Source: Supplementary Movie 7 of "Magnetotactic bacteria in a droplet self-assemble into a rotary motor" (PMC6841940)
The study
The authors enclose swimming magnetotactic bacteria (Magnetospirillum gryphiswaldense MSR-1, which carry internal magnets) in water droplets in hexadecane oil, apply a uniform horizontal magnetic field, and study motion inside and outside the droplets. The population is about half north-seeking and half south-seeking.

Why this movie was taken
It tests the effect of changing the field direction on a dense suspension (about 10^17 bacteria per cubic metre; single bacteria cannot be followed at this density). It is a single-panel ×40 phase-contrast view of the equatorial plane of one droplet, with the average intensity image subtracted; there is no fluorescence, and grey levels are not a marker. The stated droplet radius is 55 µm. The red arrow and label give field direction and strength (4 mT): up in the first frame, down in the last. In this study 1.1 µm resin beads in the oil were used to show outside flow. The printed clock runs from 0 to 23.92 s, about 0.08 s between distinct frames. White scale bar: length not confirmed for this movie.

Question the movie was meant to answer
How does the suspension in the droplet move under the field, and what, if anything, changes when the field direction is switched?

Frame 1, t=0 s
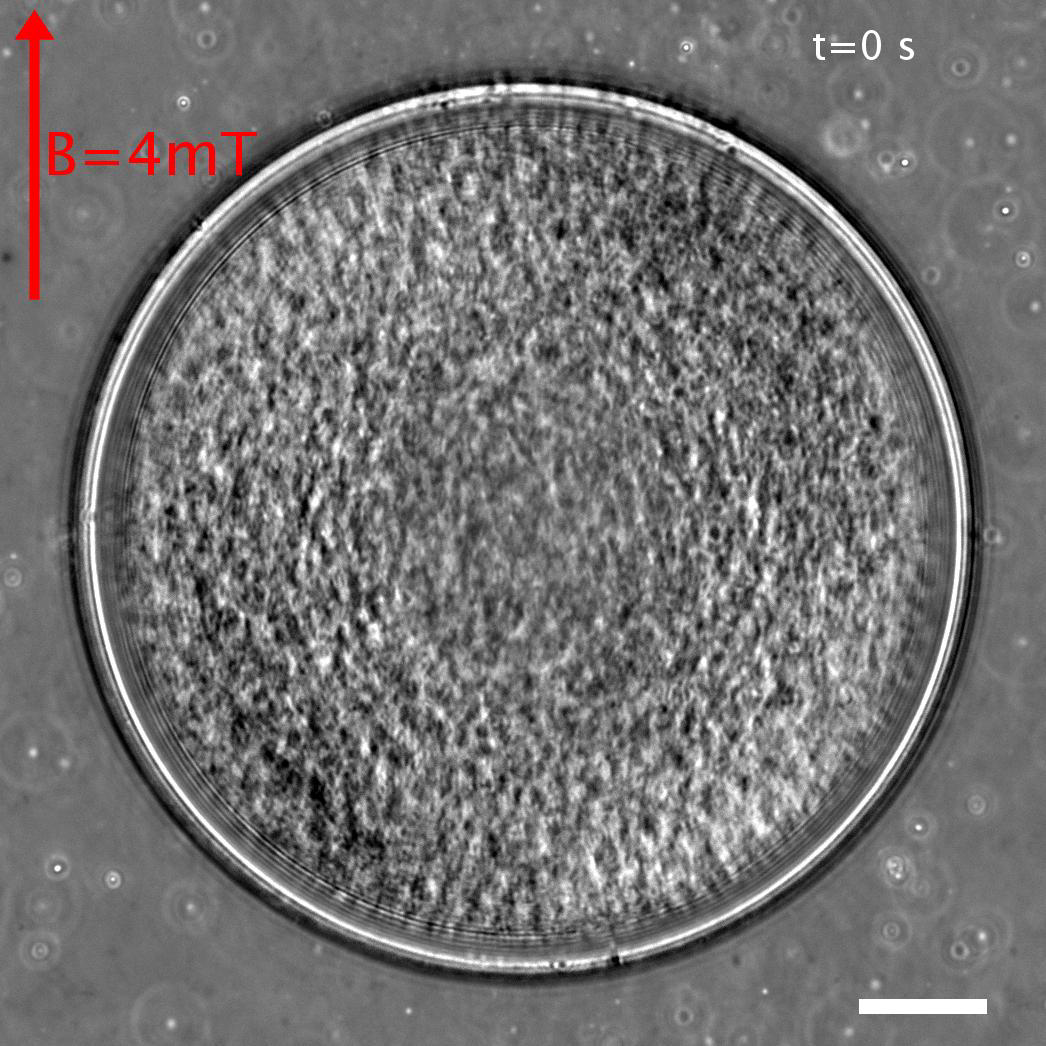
The droplet holds a crowded suspension of swimming magnetotactic bacteria, roughly 70,000 cells if the stated density and radius apply throughout. Each MSR-1 cell carries a chain of magnetosomes, membrane-bound magnetite crystals that act as a compass needle, while flagella at the cell poles propel it along its axis. In this species, a 4 mT field is known to exert a torque far stronger than thermal agitation, so cells should align with it. North-seekers then swim along the field and south-seekers against it, until the oil interface stops them at opposite ends of the droplet. There, continued swimming and magnetic torque can push on the fluid, and crowded cells can stir one another. Switching the field should turn the cells around and exchange the two groups' destinations; the test is whether any collective flow also changes.

At present the field points up, and the suspension's fine grain is elongated mostly along it, consistent with aligned cells, though individuals cannot be resolved. Alternating lighter and darker quadrants hint at differences in cell arrangement from the movie's average, but mean subtraction prevents reading them as density. Particles in the surrounding oil, probably the tracer beads, can report outside flow. A single frame cannot yet show circulation or its direction.

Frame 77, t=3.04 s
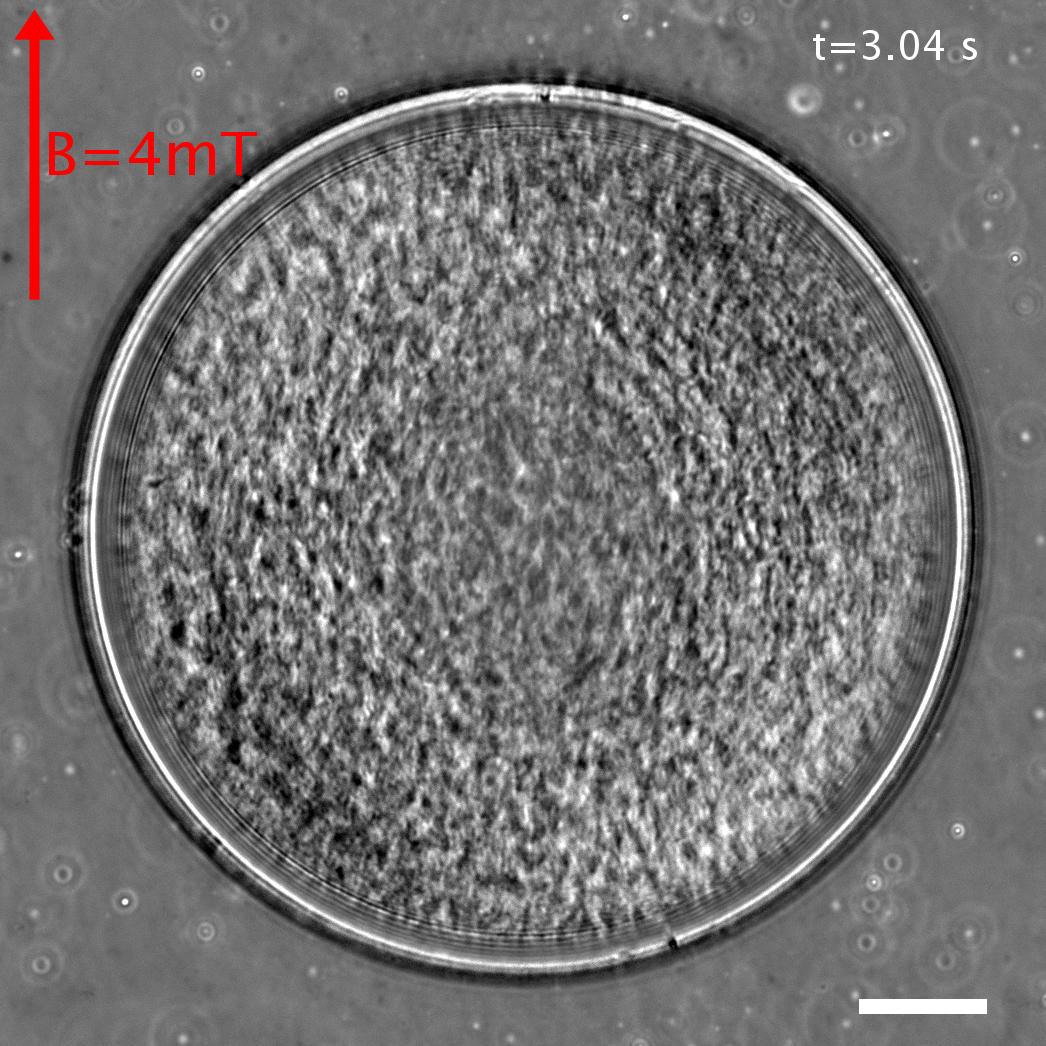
The suspension turns as one steady clockwise vortex while the field points up. Cell texture moves up the left side, right across the top, down the right side and back left along the bottom, at about 9–10 µm/s midway to the interface, slower at the centre, and below 4 µm/s in the outermost few micrometres. Neither speed nor pattern drifts over these 3 s, so this is a driven steady state. The grain nevertheless stays along the field, so magnetosome chains hold the cells aligned while the fluid carries them.

This flow would push north-seekers gathered at the upper pole to the right and south-seekers at the lower pole to the left, which fits the persistently darker upper-right and lower-left quadrants. There the interface probably tips cells off the field, and the magnetic torque pulling them upright would turn the fluid clockwise, sustaining the vortex.

The oil moves differently. Beads are drawn in at the sides and expelled near the poles at up to 2–4 µm/s, along an axis tilted some 20° toward the upper left, with little net circling. Aligned pushers would produce such straining.

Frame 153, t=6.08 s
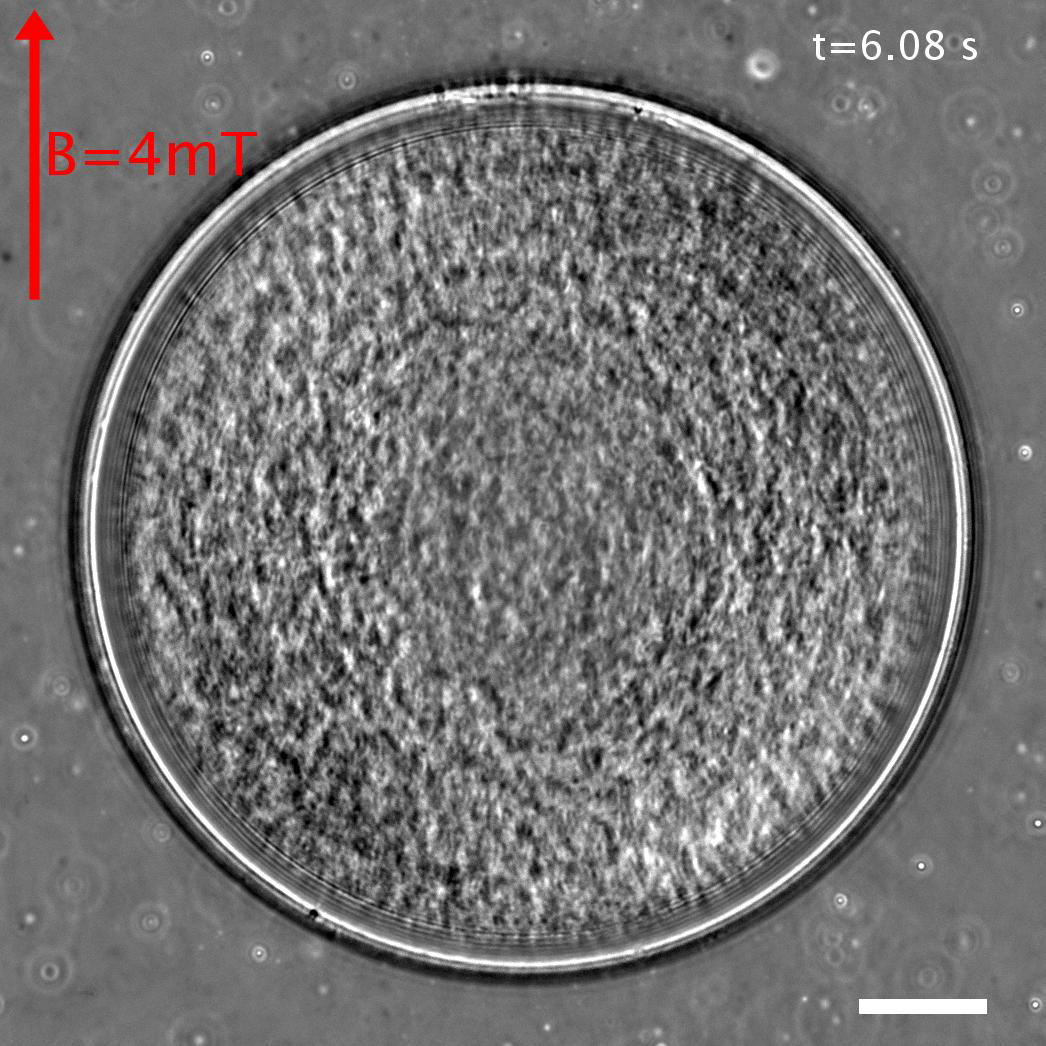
The suspension keeps its clockwise vortex unchanged under the upward field: texture still circulates at about 9–10 µm/s midway to the interface, and the darker upper-right and lower-left quadrants keep their contrast. A balance must therefore have been reached between the cells' drive and viscous drag. The grain stays along the field, so the vortex carries cells round without turning them far from it.

Outside, the droplet strains the oil. Tracers at the upper right move up and toward the field axis, several by 3–5 µm, those at the lower right move down and inward by up to 8 µm, and interface particles approach the lower pole. This is flow drawn in at the sides and expelled near the poles, as expected if swimmers push outward at both ends. Its axis leans about 20° toward the upper left, so beads just above the upper pole mostly slide left. Almost none of the fast internal rotation reaches the oil as net circling; perhaps the interface is too immobile to pass it on.

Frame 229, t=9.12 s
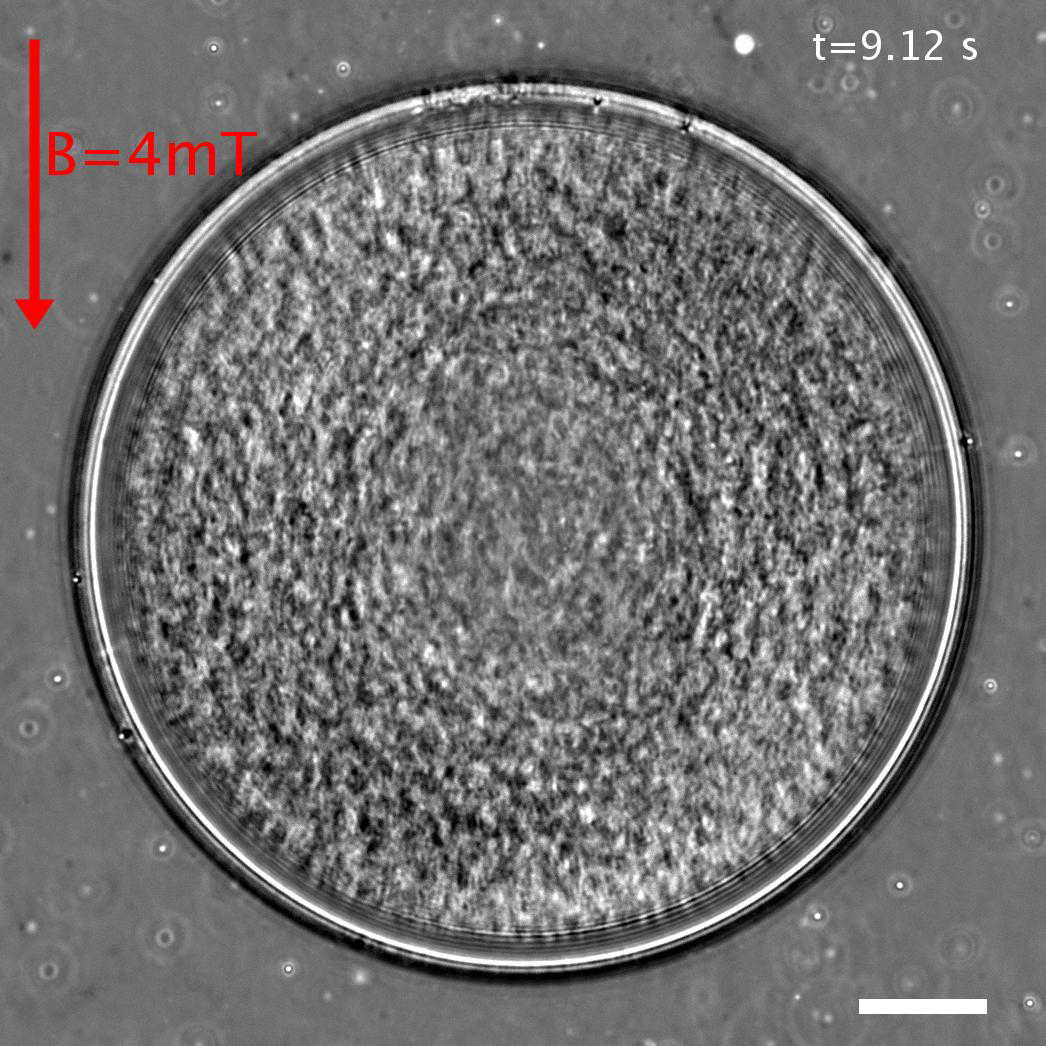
The suspension loses its drive and its magnetic order within half a second of the field being removed, then regains both when the field returns pointing down. The field goes off at about 7.5 s. The clockwise vortex falls from 8–9 µm/s to near zero by about 7.9 s, and the grain loses most of its elongation. Until 8.8 s only a slow, opposite drift of 1–2 µm/s remains, of unclear cause. Swimming alone cannot sustain the vortex, so magnetic torque or the alignment it imposes must drive it. The quadrants outlast the flow and fade only slightly, since cells redistribute only as fast as they move.

The oil stops too: the tilted straining flow almost vanishes, and the large tracer above the upper right nearly halts. Without inertia at this scale, flow needs continuing drive.

The field is down from 8.88 s. By 9.12 s the grain is largely realigned, and texture again moves clockwise, at about 5 µm/s. This is what cells still in their old places would do: north-seekers at the upper right now swim down the right side, and south-seekers at the lower left swim up the left.

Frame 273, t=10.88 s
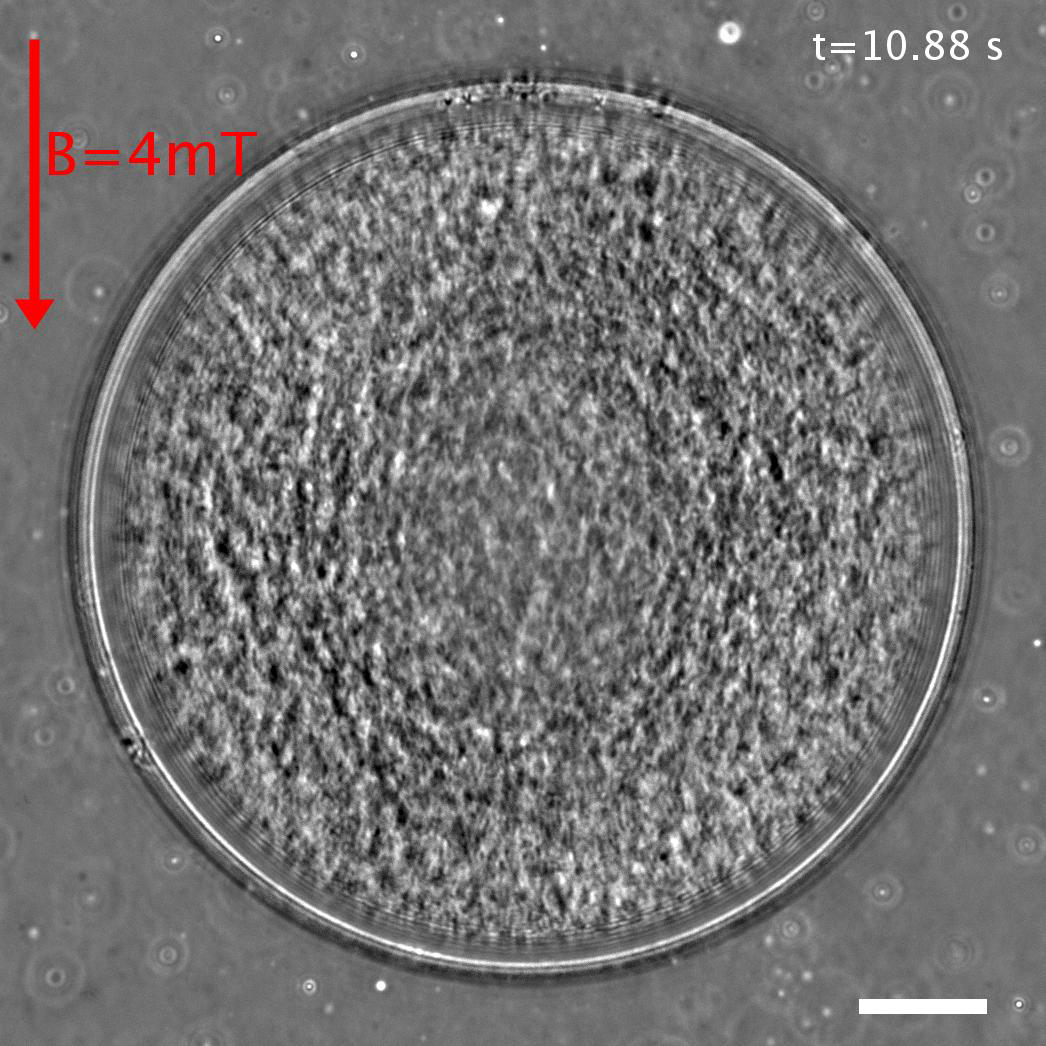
The realigned cells first keep the droplet circulating clockwise, then lose that circulation although the field holds steady. Texture moves up the left and down the right at 5–6 µm/s just after 9.1 s, but has slowed to about 2 µm/s by 10.7 s. Near the interface the sense has already turned weakly counterclockwise by 10.3–10.9 s. A brief clockwise phase fits two migrating streams, north-seekers swimming down the right and south-seekers up the left, that fade as the cells arrive. The quadrant contrast falls smoothly to under half its earlier value over the same seconds, supporting a redistribution of cells; a focus step near 10.2 s does not interrupt the decline.

The straining of the oil returns at once, inward at the sides and out at the poles, at up to about 3 µm/s near the lower right. Pushers turned head-to-tail still push outward at both ends, so this part depends on the field's axis, not its polarity. Its earlier tilt has gone, however, and the strain is now nearly symmetric about the field, so the tilt follows how the cells are arranged.

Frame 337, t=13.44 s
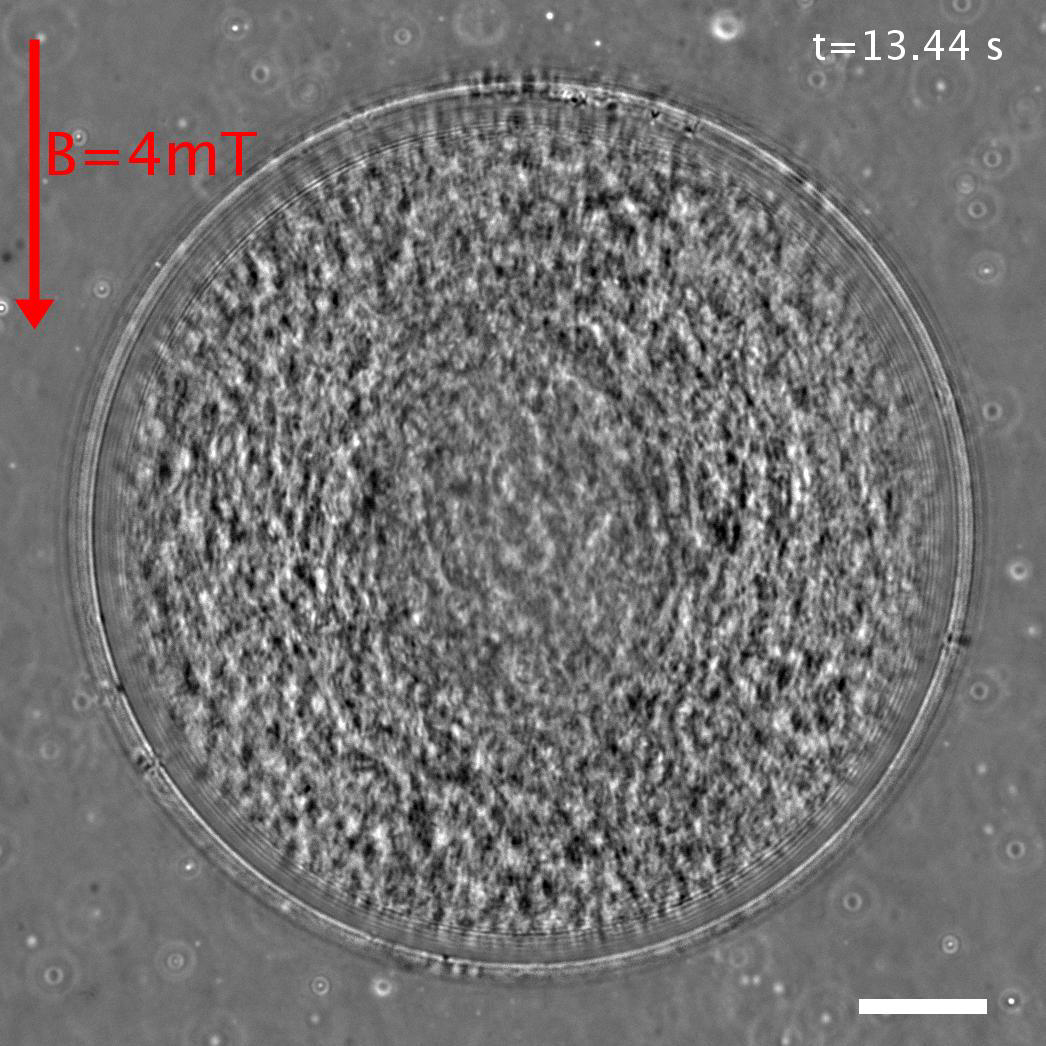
The vortex reverses in this interval. The residual clockwise motion of the core dies at about 11 s, and counterclockwise flow then spreads inward from the outer layers and strengthens, reaching about 5 µm/s by 13.4 s. Texture now moves down the left side, right along the bottom and up the right side. The quadrant contrast passes through zero near 12.7 s and begins to return with opposite sign, so flow and cell arrangement change over together. The several-second delay fits cells crossing the droplet to rebuild accumulations at their new ends, since alignment itself was already complete.

The direction is probably set by where the cells came from. North-seekers descending the right side would meet the interface at the lower right, and south-seekers at the upper left. Cells tipped by the interface there, and pulled back toward the field, would turn the fluid the other way.

The oil does not simply circle. Beads above the upper pole slide right by up to 6–7 µm, those near the lower pole slide left, and those on the right flank rise: a straining flow whose axis has swung to about 30° toward the upper right.

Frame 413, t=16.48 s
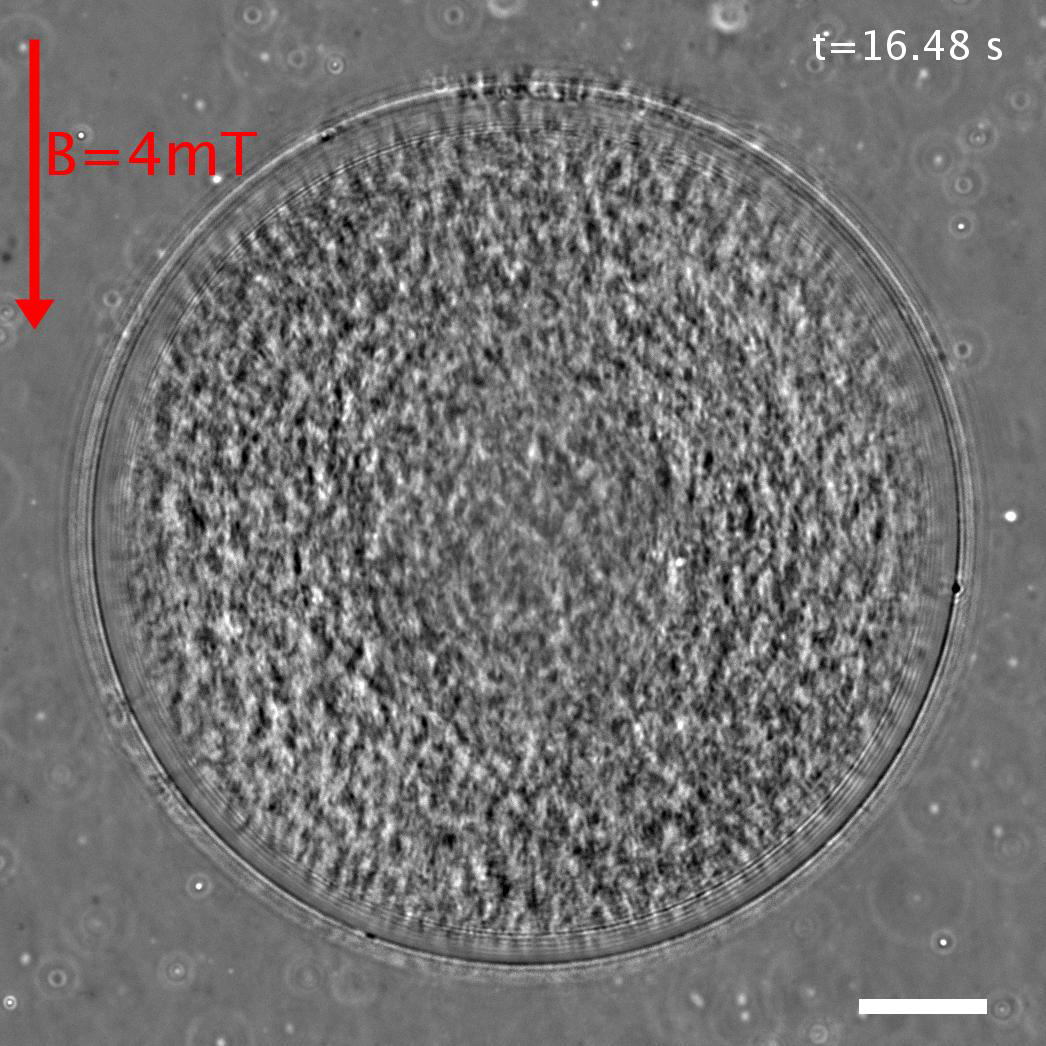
The counterclockwise vortex grows to full strength. Texture circulation rises from about 5 to 9–10 µm/s midway to the interface by about 16 s, matching the speed of the clockwise vortex before the switch. Darker upper-left and lower-right quadrants strengthen in step and begin to level off by 16.48 s, as expected if the two groups of cells are settling into the mirror image of their earlier places, and if that arrangement sets the vortex's drive. Grain in the core leans about 4° left of the field, whereas under the upward field it leaned about 1° right. Counterclockwise shear turning cells against the magnetic torque would shift it this way.

The oil keeps the straining flow tilted about 30° toward the upper right. Beads beside the right flank rise by 6–9 µm (2–3 µm/s), the interface particle there climbs about 6 µm, matches on the left and lower left sink by 1–3 µm, and beads above the upper pole still move mostly right. The tilt explains these together; a weak counterclockwise circling in the oil, well below 1 µm/s, begins to add to it.

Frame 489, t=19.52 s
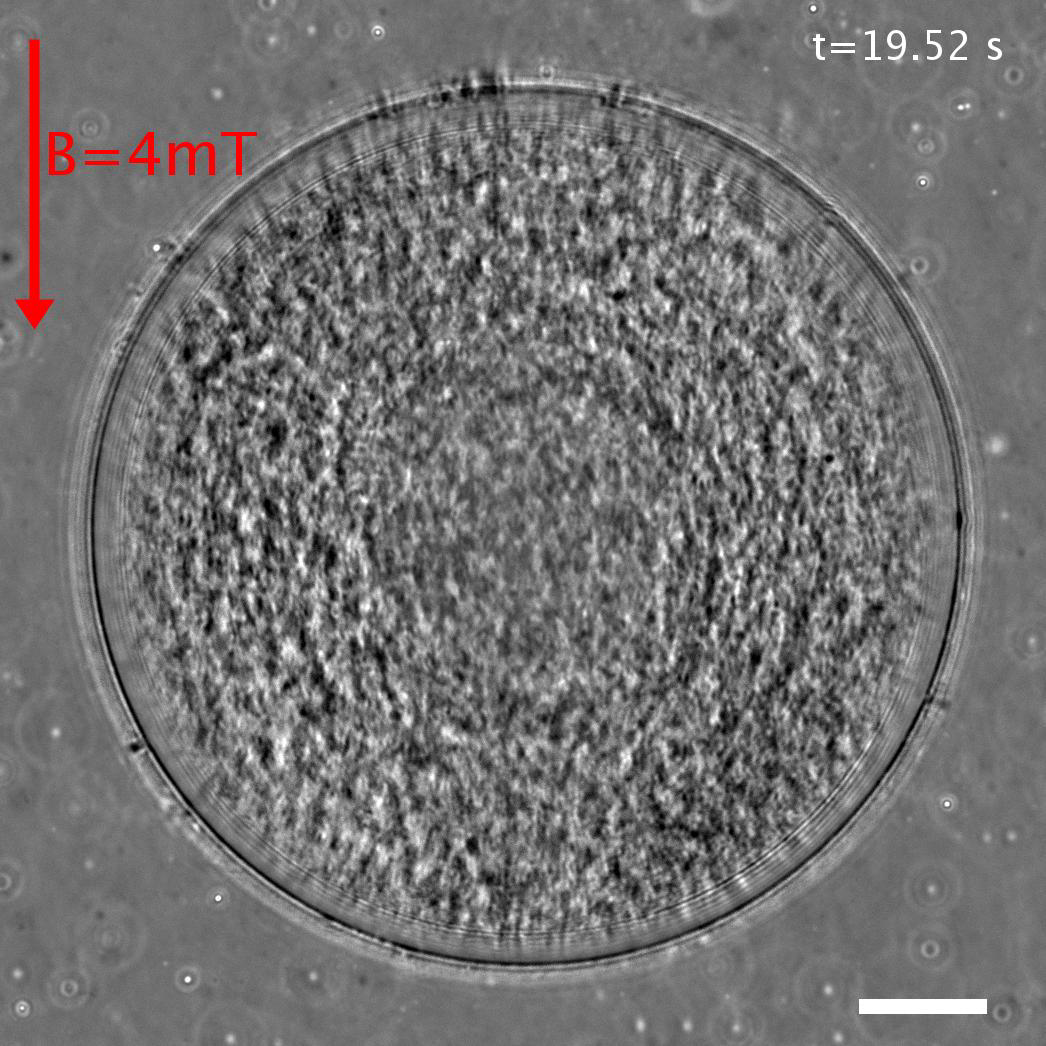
The suspension now holds a steady counterclockwise vortex, texture circulating at about 9–10 µm/s midway to the interface with no further acceleration. The darker upper-left and lower-right quadrants have also stopped strengthening, so the rebuilt arrangement of north- and south-seekers is probably complete, some 8–9 s after the downward field came on.

The cells keep driving a skewed straining flow in the oil. On the right flank, the interface particle climbs about 9 µm and passes the droplet's midline still moving, and a tracer beside it rises about as far (3 µm/s). Straining symmetric about the field would leave almost no motion along the interface there. Beads move right by up to 5 µm above the upper pole's left side, and left by up to 9 µm near the lower right. An axis tilted nearly 30° toward the upper right accounts for most of this, with slight counterclockwise circling added. This is roughly the mirror image of the lean under the upward field, as expected if the tilt follows the vortex or the displaced cells.

